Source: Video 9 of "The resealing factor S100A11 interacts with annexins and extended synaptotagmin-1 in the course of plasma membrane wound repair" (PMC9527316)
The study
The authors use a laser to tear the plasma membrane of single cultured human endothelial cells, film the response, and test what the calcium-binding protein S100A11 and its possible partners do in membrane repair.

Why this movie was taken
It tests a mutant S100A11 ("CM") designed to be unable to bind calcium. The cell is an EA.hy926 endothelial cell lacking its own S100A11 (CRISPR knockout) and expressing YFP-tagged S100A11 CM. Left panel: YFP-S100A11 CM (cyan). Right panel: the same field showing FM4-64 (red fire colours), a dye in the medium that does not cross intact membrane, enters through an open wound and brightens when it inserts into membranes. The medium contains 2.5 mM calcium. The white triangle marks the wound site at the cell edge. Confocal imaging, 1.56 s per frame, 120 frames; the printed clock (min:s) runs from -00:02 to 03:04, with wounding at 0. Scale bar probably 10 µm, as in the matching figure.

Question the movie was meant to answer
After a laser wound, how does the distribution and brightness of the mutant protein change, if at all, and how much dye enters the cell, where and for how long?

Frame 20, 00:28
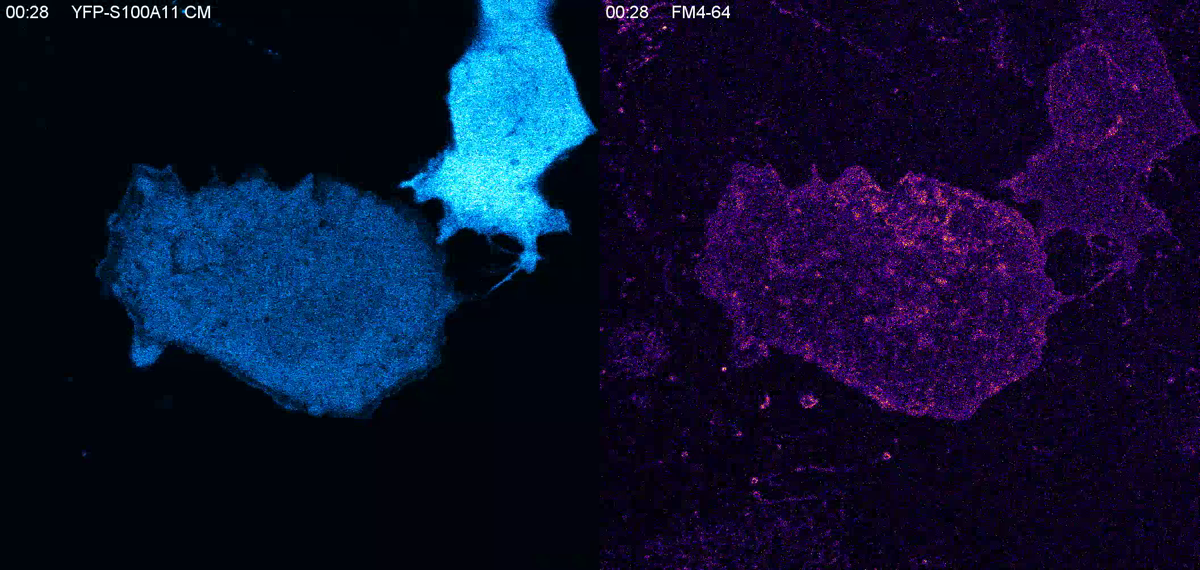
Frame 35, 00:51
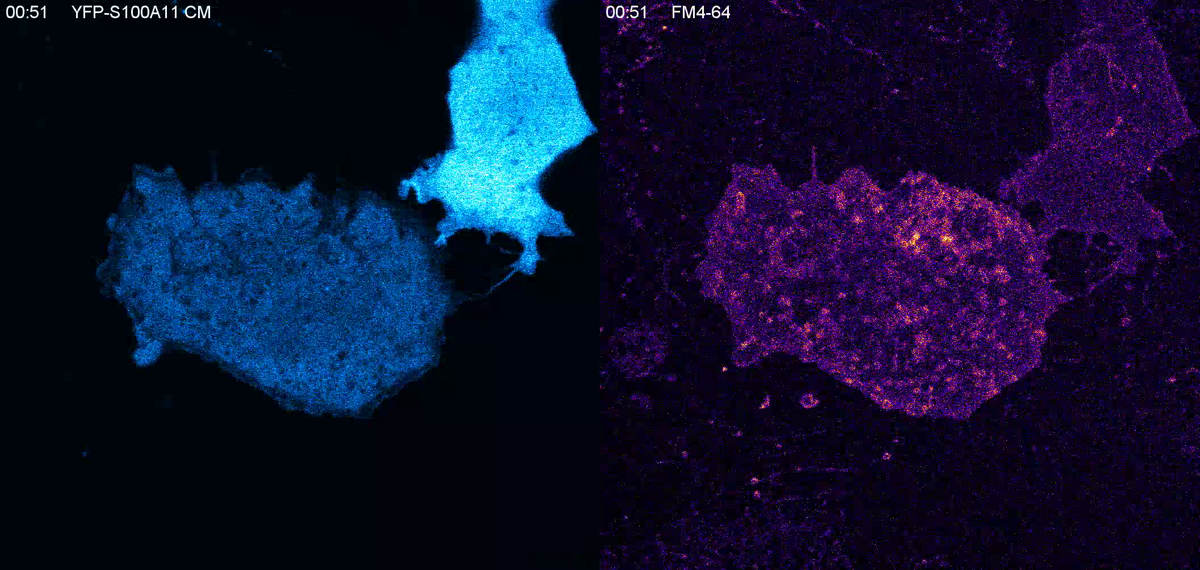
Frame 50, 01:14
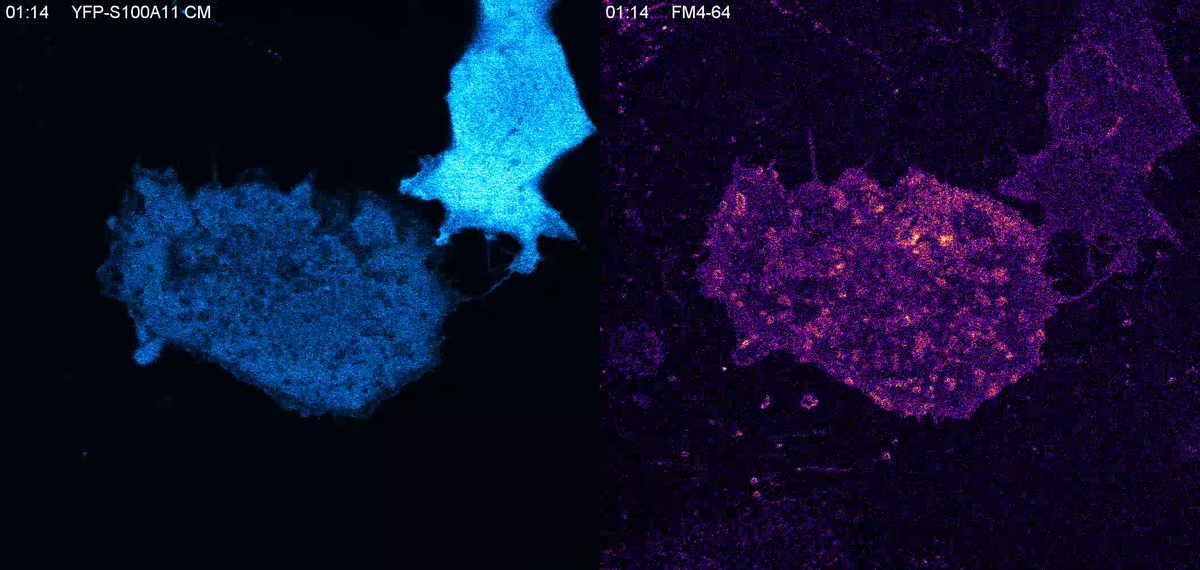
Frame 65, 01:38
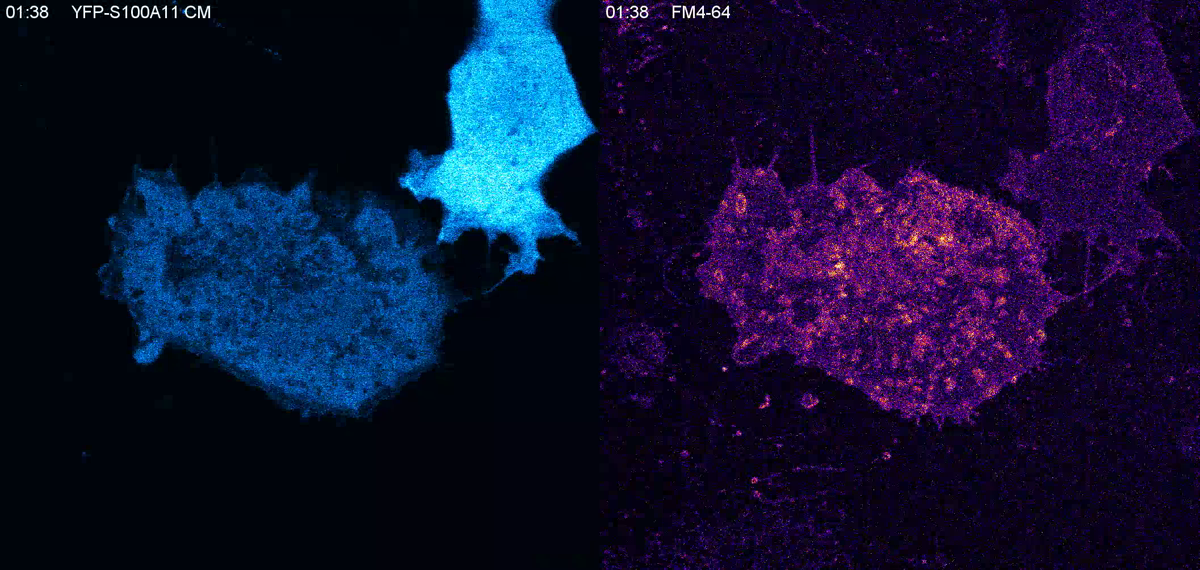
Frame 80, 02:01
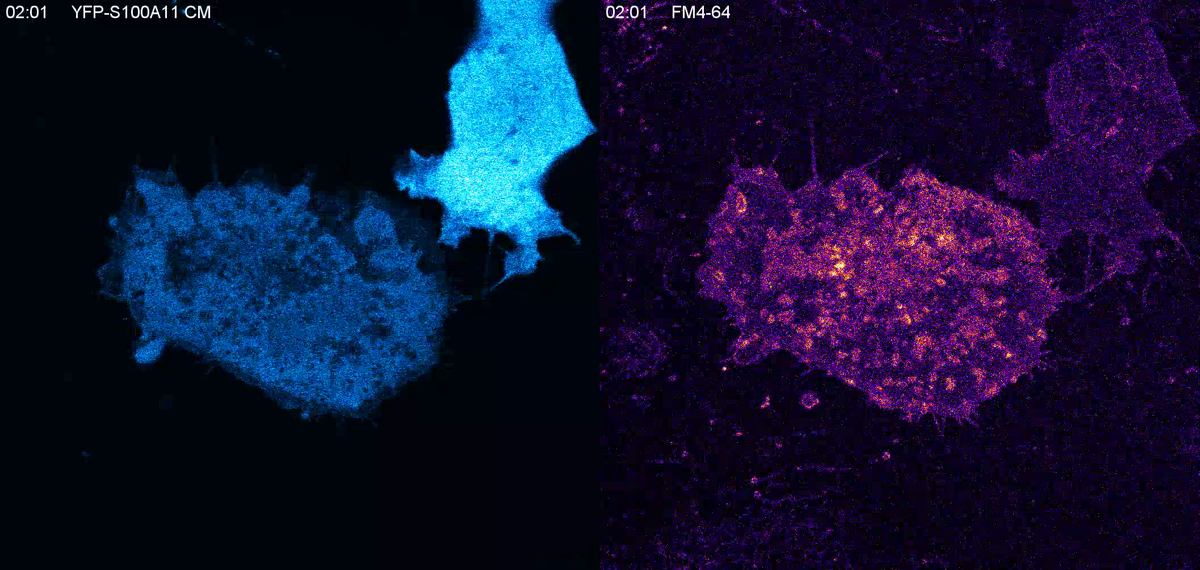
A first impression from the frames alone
Mutant loss slows abruptly while FM4-64 staining goes on rising for almost two more minutes. Seen: the mutant falls steeply for roughly the first 25 s, then nearly levels off with substantial signal left, while dye staining spreads and brightens until about 02:25. The neighbour shows neither change. Known: FM4-64 is far smaller than a YFP-tagged dimer and fluoresces on binding membrane. Inference: the hole may narrow to a size-selective leak, the remaining protein may be an immobile or bound pool, or early YFP loss may partly be quenching that reaches equilibrium. If the leak is size-selective, dye entry and protein retention report different stages of repair, and a dye-only assay would miss the first.

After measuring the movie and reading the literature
Protein loss stops early while dye keeps rising
In one laser-wounded endothelial cell, more than half of the fluorescent mutant S100A11 signal went within about 45 seconds and almost none after that, while a membrane dye kept brightening inside, but the film cannot tell whether the hole had closed to protein or the remaining protein was simply held.

The film cannot say whether the hole was still open after 45 s: no dye was added late, no inert tracer was used, and one dataset in the paper points against closure. What follows rests on 1 of 1 CM cell.

The observation stands. The mutant's signal halves in about 22 s, reaches about 0.42 by 45 s and stays there to 184 s while the expressing neighbour is steady. FM4-64 is flat for about 12 s, then rises to 2.7 times its value and is still rising at the end, not finished at 02:25. The slowing need not be abrupt; one exponential to a plateau fits nearly as well as a break.

The early fall is not simple leakage. It is graded from the wound, but 6-7% disappears within 1.6 s some 30 um away and in the nucleus. Quenching by entering ions or dilution may add to efflux; EYFP's sensitivity to chloride and pH is known, but the variant used is not stated in the passages read.

For the plateau, a coarse diffusion model rejects only one case clearly: a hole that stays open with all the protein mobile (rmse 0.171, or 0.086 with quench). Sealing by 30 s with quench fits (0.031). So does an open hole with 40% of the protein held (0.022, though with implausibly fast diffusion; 0.051 otherwise), and the best fit mixes all three (0.018). Measurement therefore does not choose between closing and holding. The local YFP changes I first read as displaced mobile cytosol shrink to about +10% and -9% per 100 s, or less, when regions are chosen independently.

A single size-selective hole is less likely, since it should throttle the dye far more than the 2- to 4-fold fall in FM slope; that is inference. After bead wounding, most knockout cells admit late dextran, which counts against early closure and against a narrow pore, with the caution that the wound differed.

Elsewhere, 1 of 5 opened movies shows a similar pairing (Video 7), but ANXA2 binds membrane and its published near-wound curve shows no clear plateau. Three repaired cells show neither large loss nor dye rise.

The paper already plots both halves in Fig 5E and 5F, the protein for 31 s only, and ascribes the loss to leakage. Its mean curve falls faster than this cell. What remains new is modest: in one cell the two readouts run on different clocks, so dye entry alone should not be read as protein leakage, or the reverse.

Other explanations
1. Hole still open, remaining YFP held (about 35%). For: open-plus-40%-held fit as good as sealing; dextran result; fixed pattern (correlation 0.85 over 50 frames). Against: nucleus and cytoplasm keep about the same fraction (0.43-0.45 v 0.41); realistic D fits less well. Divergence of YFP regions does not decide it, being small with independent selection.
2. Size-selective hole, the first reader's lead (about 10%). For: protein retained while dye rises. Against (inference): a single hole narrow enough to exclude a 39-78 kDa protein should cut dye flux by orders of magnitude; FM slope falls 2- to 4-fold. Many small defects would rescue it. Late dextran entry also counts against it.
3. Early fall wholly YFP quench by chloride or pH (about 10%). For: instant distant drop, no nuclear lag; EYFP responds to both. Against: gradient from the wound; 57-59% loss is large; YFP variant not stated in passages read.
4. Dilution by swelling or thinning in the optical section (about 5%): not testable in 2D.
5. Bleaching, drift, display scaling: rejected by the steady neighbour.
The late FM rise may be continued influx, dye moving from outside the section, endocytosis or movement along membrane; not separable here.

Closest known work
PMC9527316 (source, opened): same experiment, plots near-wound protein loss with plateau and whole-cell FM rise, attributes loss to leakage. Left as new: whole-cell YFP to 184 s set against FM in the same cell.
PMC5964096 (opened in passages): Dictyostelium laser pores; end of propidium iodide influx taken as pore closing; larger wounds leak longer. No paired protein efflux in passages read.
PMC4047046 (opened in passages): EYFP chloride and pH sensitivity; not a wound study.
PMC10161044 (opened in passages): endothelial repair scored by two-step dextran or dextran/propidium iodide, the kind of late-probe test missing here.
PMC12418099 (abstract only): digitonin removes cytosolic protein.
Nine searches returned no paper pairing a protein plateau with continued FM entry; the search covers titles and abstracts only.

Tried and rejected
Bleaching, focus or scaling. A sharp break as a requirement. FM rise ending at 02:25. FM bleed-through making the YFP plateau (YFP-FM correlation about -0.6). FM rise as relocation of visible dye only: no grid square lost FM after 45 s, out-of-section dye not excluded. Signal moving outside the first-frame mask. Open hole with fully mobile protein. My own earlier +13/-45% redistribution: largely a selection effect, cut to about +10/-9% or less. My own argument that the plateau implies closure: weakened, because held protein fits too. A check returned no output and was replaced by a check.

